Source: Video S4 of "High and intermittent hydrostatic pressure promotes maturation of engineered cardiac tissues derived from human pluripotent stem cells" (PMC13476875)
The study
The authors build engineered cardiac tissues (ECTs) from human iPSC-derived cardiomyocytes, endothelial cells and mural cells in a collagen/Matrigel gel, apply intermittent hydrostatic pressure, and test what this does to the tissue. The established protocol is cyclic pressure of 50 kPa, 1 h/day for 3 days, after 2 weeks of culture.

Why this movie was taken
To look at calcium handling in beating tissues. ECTs were loaded with the calcium indicator dye Calbryte 520 (green, brighter when intracellular calcium rises) and filmed by fluorescence microscopy with a FITC filter. The text cites this video for spontaneous beating. Printed labels name the conditions: the first frame reads "Control (+Endo)" (no pressure training), the last "MCTR (+Endo)" (mechano-culture training, i.e. pressure training). "+Endo" means the tissue contains endothelial cells. The two conditions appear to be shown one after the other. iPSC line, frame interval, playback speed and scale are not stated for this movie.

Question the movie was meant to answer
How does the calcium signal behave over time in control and pressure-trained tissues, and do the two differ?

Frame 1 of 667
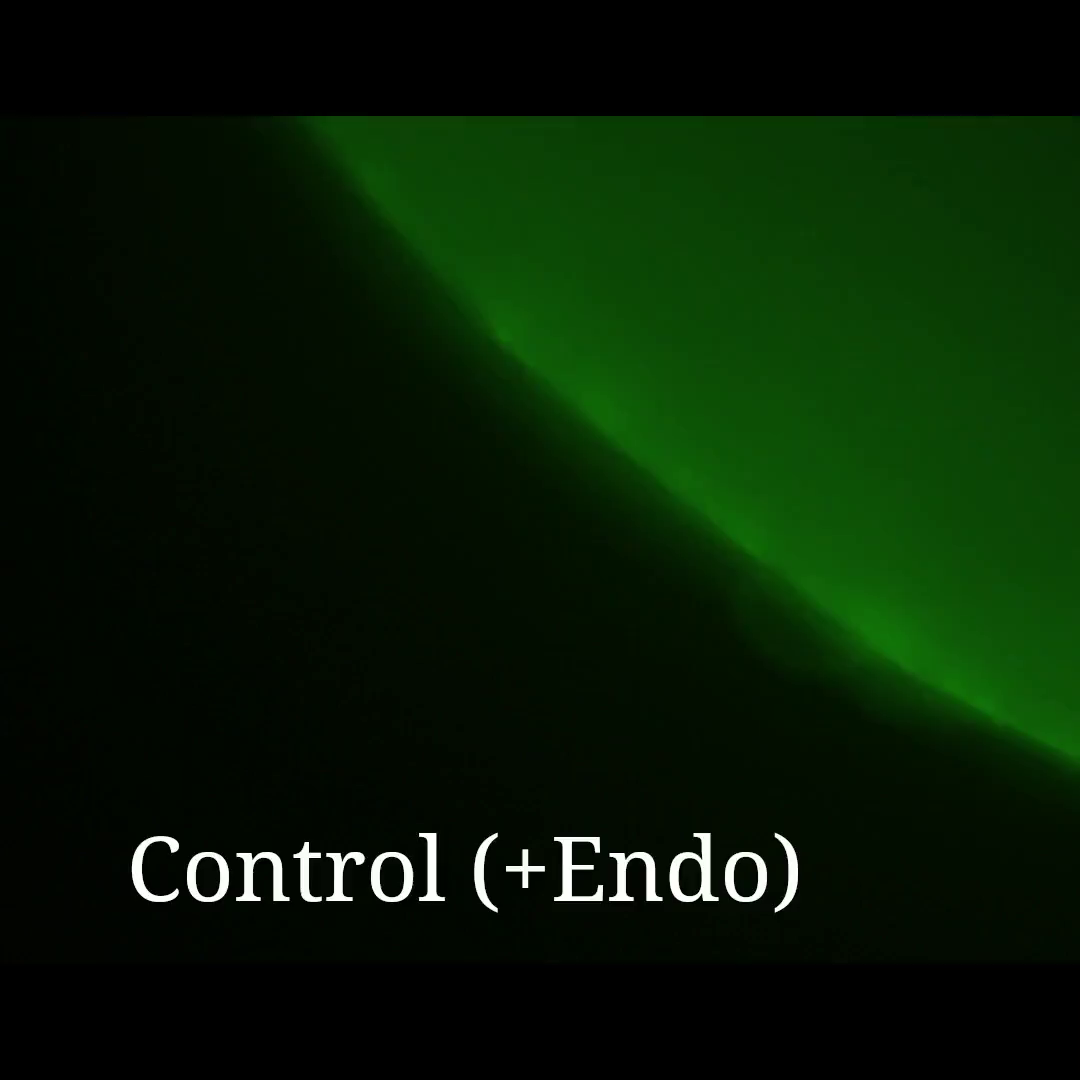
The tissue is a slab of human iPSC-derived cardiomyocytes, endothelial cells and mural cells held in a collagen/Matrigel gel, here the control that received no pressure training. Cardiomyocytes drive its beat: in such cells generally, a spontaneous depolarisation opens L-type channels, the entering calcium triggers release from the sarcoplasmic reticulum through ryanodine receptors, and calcium binding to troponin starts contraction. SERCA and the sodium-calcium exchanger then clear it, and the cells relax. Gap junctions pass the depolarisation on, so a well-coupled tissue should brighten nearly as one. Endothelial and mural cells do not pace the beat, but may shape cardiomyocyte maturation through matrix and paracrine signals. Calbryte 520 reports the cytosolic calcium rise, so the movie tests the rhythm, size and synchrony of these transients without and then with training.

At this moment the cells hold a moderate, fairly even Calbryte signal up to the tissue's smooth, curved margin, with no isolated bright cells or wavefront. The tissue is probably near diastolic calcium, but one frame cannot separate rest from part of a transient. The brighter rim may reflect denser cells or better dye loading there, or simply thickness and focus, so it is not evidence of higher calcium.

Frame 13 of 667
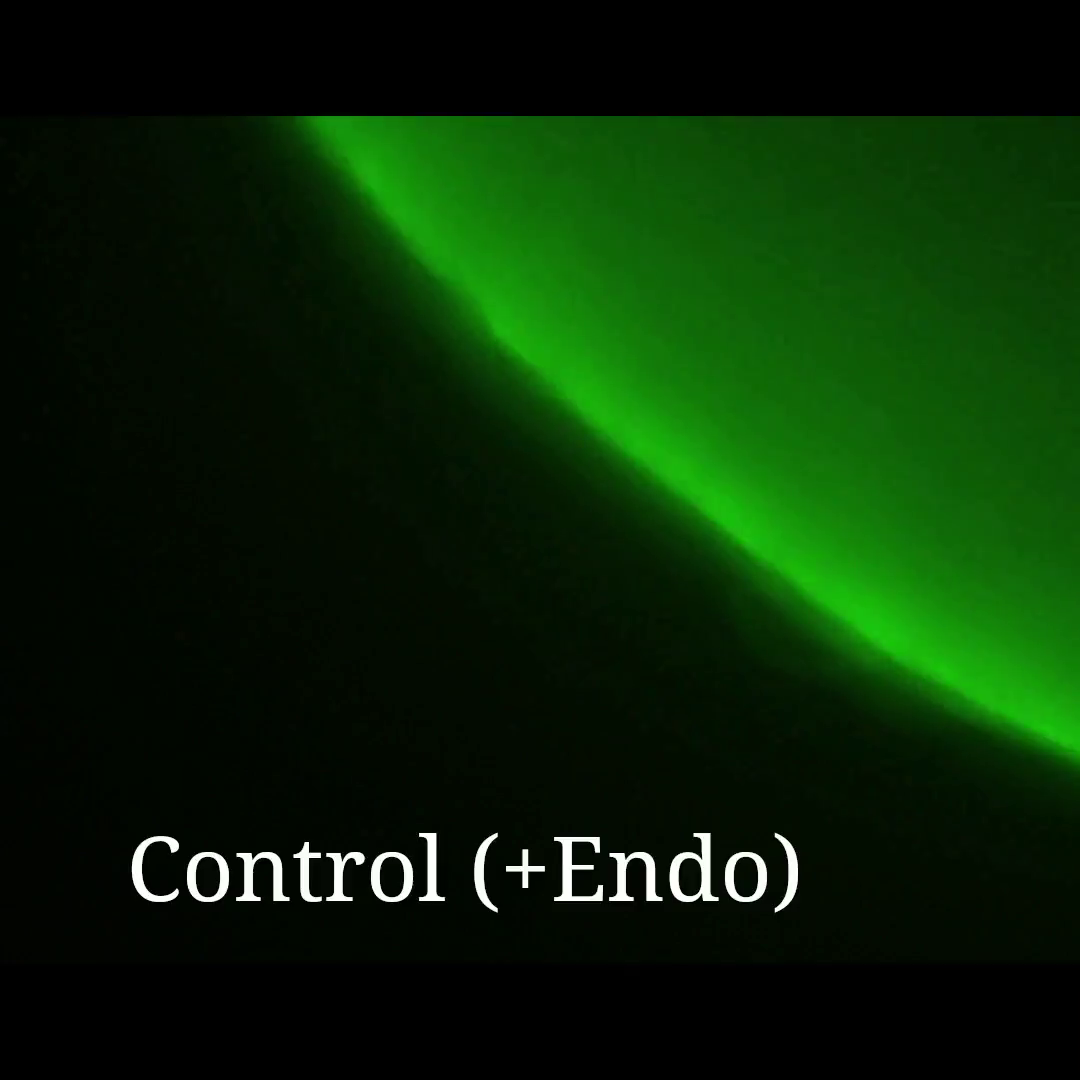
The control cardiomyocytes fire a calcium transient. Calbryte stays at its starting level through about frame 5, jumps by frame 7, then climbs more slowly to frame 13, so the earlier frames were indeed near diastole. A steep start is what calcium-induced release predicts: L-type entry opens ryanodine receptors, and cytosolic calcium rises until release slows and SERCA and the exchanger catch up. No decline has begun, so clearance does not yet outweigh release.

Cells along the whole visible margin brighten within the same short step, with no travelling front. That fits electrical coupling through gap junctions, although a fast wave could cross this field between frames.

The rim gains more signal than the interior, even relative to its start. Thickness alone would not readily explain this; the rim probably holds more active or better-loaded cardiomyocytes, though unresponsive background could dilute the interior signal. The margin barely moves, so shortening here is small, or has yet to develop.

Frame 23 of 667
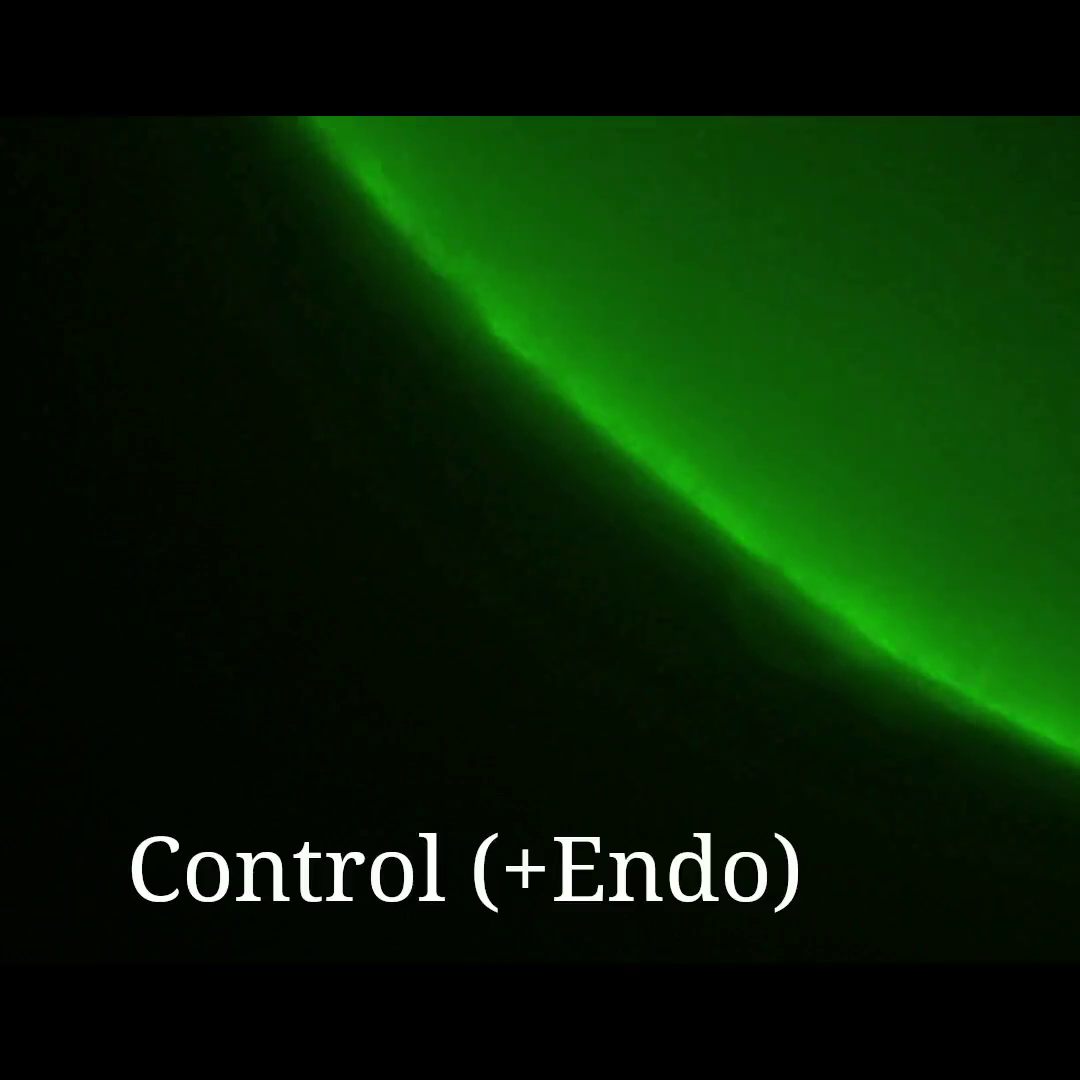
The control cardiomyocytes pass the peak of this transient and begin clearing calcium. Calbryte holds a plateau through about frame 19, when release and removal are roughly balanced, starts to fall by frame 21 and has lost about a quarter of its rise by frame 23. The fall is more gradual than the jump at onset, as expected when release is a brief regenerative burst and removal depends on transport: SERCA pumping calcium back into the sarcoplasmic reticulum and the sodium-calcium exchanger extruding it. Slow decay is common in immature iPSC-cardiomyocytes with low SERCA activity, but dye buffering can also prolong it, and without a time scale this rate cannot be judged.

Cells along the whole margin dim together, so recovery looks as synchronous as activation at this sampling. The rim again changes most and the interior little, which supports the earlier view that the rim supplies most of the responsive signal.

The margin is not pulled inward, but a small notch in it slides along the edge by under 1% of the field width and is still well displaced at frames 21 to 23, as calcium falls. That small, late movement is what contraction following calcium would give, probably with most of the shortening elsewhere.

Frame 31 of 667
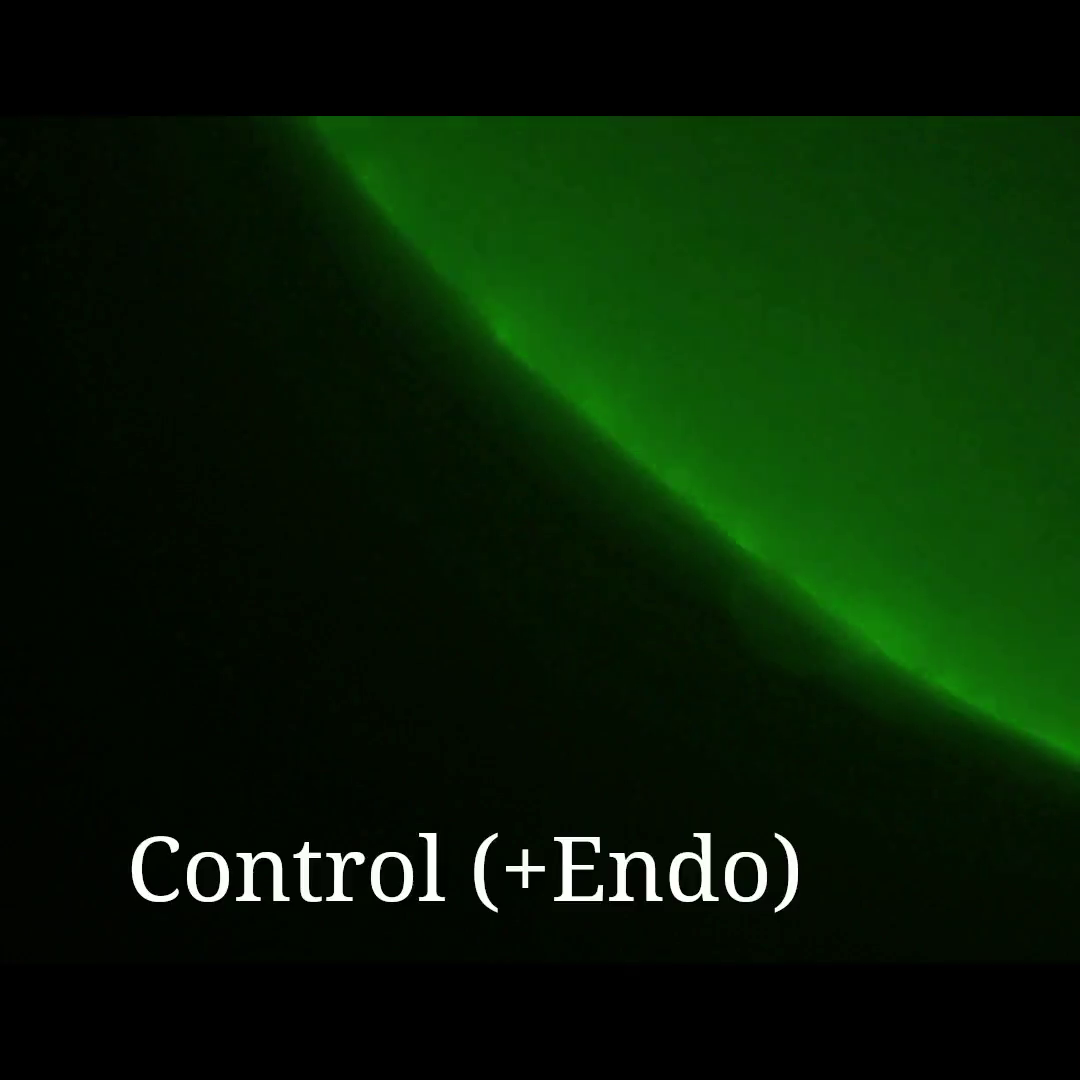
The control cardiomyocytes clear most of this transient's calcium and head toward diastole. Calbryte along the margin falls fastest to about frame 27, then more slowly, and at frame 31 about a quarter of the rise still remains. This slowing is expected of SERCA and the sodium-calcium exchanger, which work more slowly as the calcium they bind becomes scarce, though slow release of calcium from the dye and other buffers could add to it. Part of the remaining signal is calcium still being cleared and part is resting calcium plus dye background, so it does not by itself mean diastolic overload.

The rim dims along its whole length with no patch lagging or re-firing, so nothing here suggests local after-release or uncoupled cells. No new upstroke has begun.

The notch in the margin slides back along the edge to near its resting place by about frame 29 to 31, a small relaxation movement that accompanies the calcium fall. The margin shows no outward shift, so the motion in this region stays small.

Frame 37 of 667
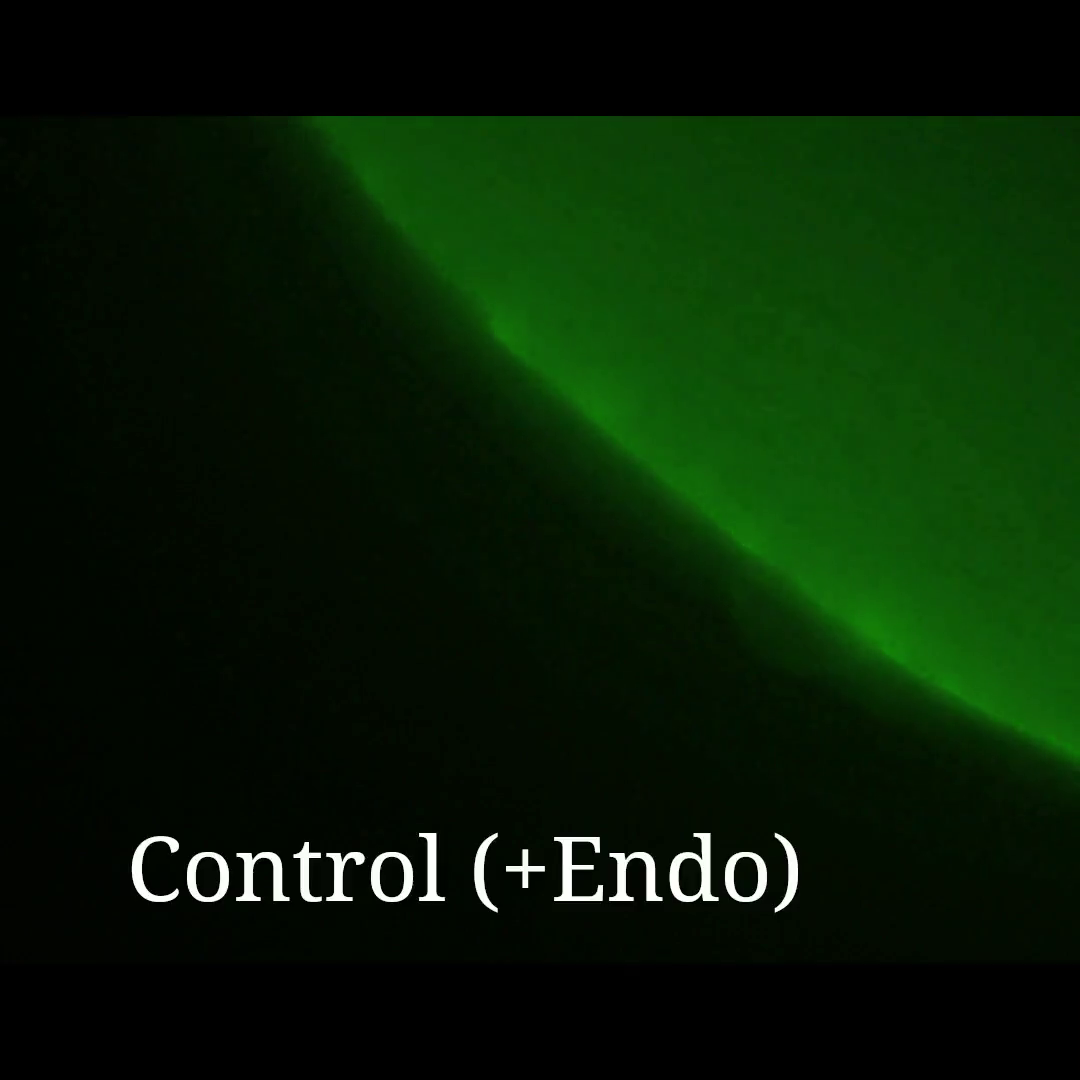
The control cardiomyocytes approach the end of calcium clearance and settle into diastole. Calbryte along the rim keeps sinking gently from frame 31 to 37, when only about a tenth of the rise or less remains, and the rim stands only modestly above the interior. Calcium entry and leak from the sarcoplasmic reticulum are probably now nearly balanced by SERCA and the sodium-calcium exchanger.

No part of the margin brightens again, so no visible group of cells fires early. Pacemaking cells, wherever they lie in the tissue, may already be drifting toward threshold, but Calbryte would not report that voltage change directly.

The notch in the margin stays put within the precision of the images, so the small mechanical recovery was essentially over by about frame 31, while the last of the Calbryte signal was still falling. That is plausible, because force needs calcium on troponin above a threshold, but slow unbinding from the dye could also stretch the optical tail beyond the true calcium fall.

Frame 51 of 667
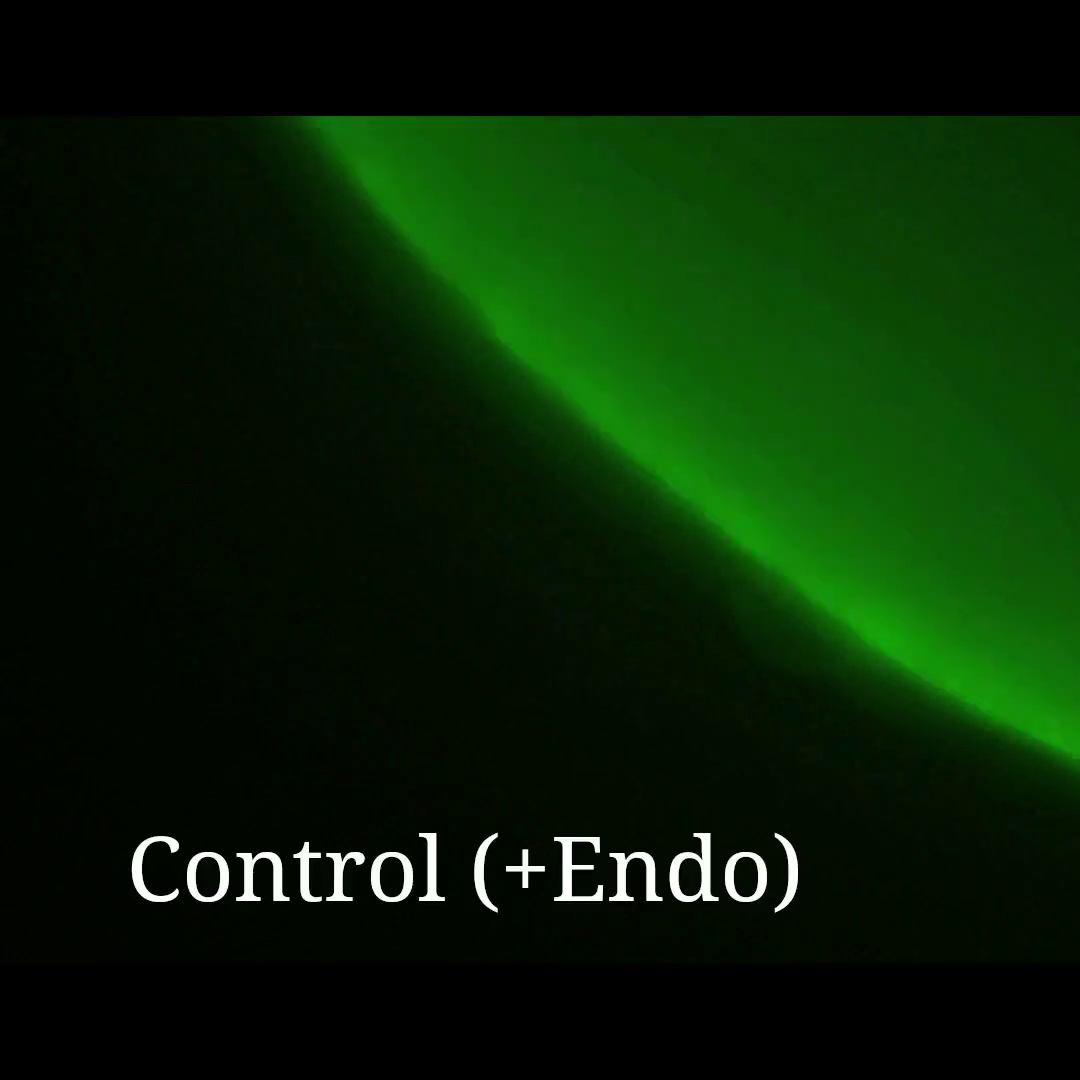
The control cardiomyocytes fire a second spontaneous calcium transient. Calbryte along the rim sinks slightly further through about frame 44, stays near its floor to frame 49 and jumps by frame 51. The quiet stretch followed by an abrupt rise is what a pacemaking group reaching threshold would produce: L-type entry triggers ryanodine-receptor release within a few frames. What drives the pacemaking, whether membrane currents or spontaneous store release feeding the exchanger, cannot be told from this signal.

Onset to onset is about 44 frames, a first estimate of the control's cycle, though one interval does not establish regularity. Calcium appears to return to its floor before the new beat, so this pace leaves enough time for clearance.

The whole rim again brightens in one step, more than the interior, which repeats the first beat's pattern and supports good coupling. The margin shows no clear inward pull yet; shortening normally lags calcium.

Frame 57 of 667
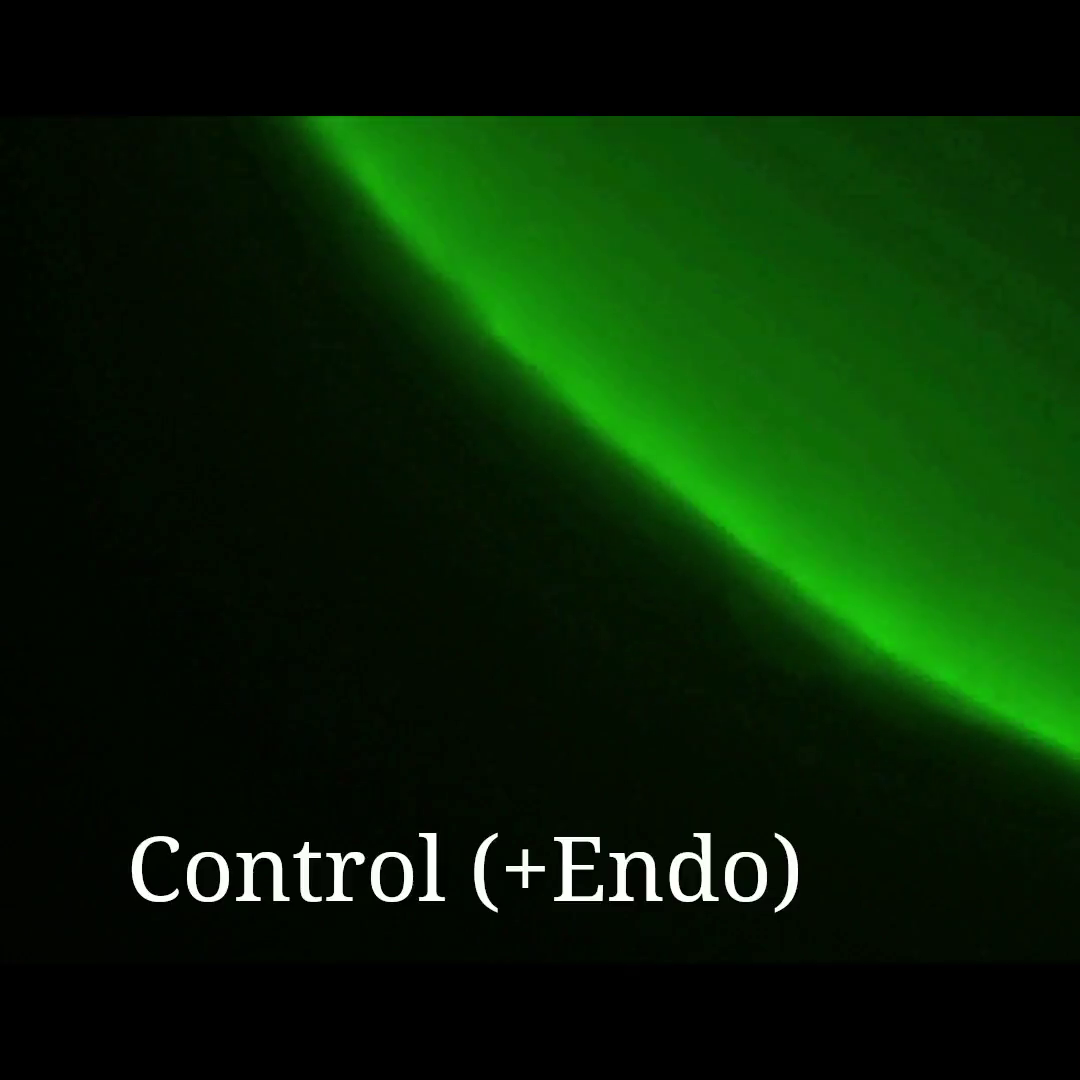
The control cardiomyocytes carry the second transient up to near its peak. Calbryte along the rim rises strongly through frame 55, then gains little by frame 57, so calcium release is probably slowing as SERCA and the exchanger catch up. The first beat also took about six frames from its jump to its early plateau. That similar timing suggests release and store refilling repeat from beat to beat, though two beats are a small sample.

The rim brightens along its whole length with no lagging patch, and the interior gains less, as before. The faint bands that run parallel to the margin follow steps of brightness and also appear outside the tissue, so they belong to the image and should not be read as aligned cardiomyocytes.

The notch again slides a little way along the margin, as in the first beat, while the edge is not pulled inward. The repeat supports a small contraction-driven movement here. Its small size says nothing about force, because the tissue may be held under load and most shortening may lie elsewhere.

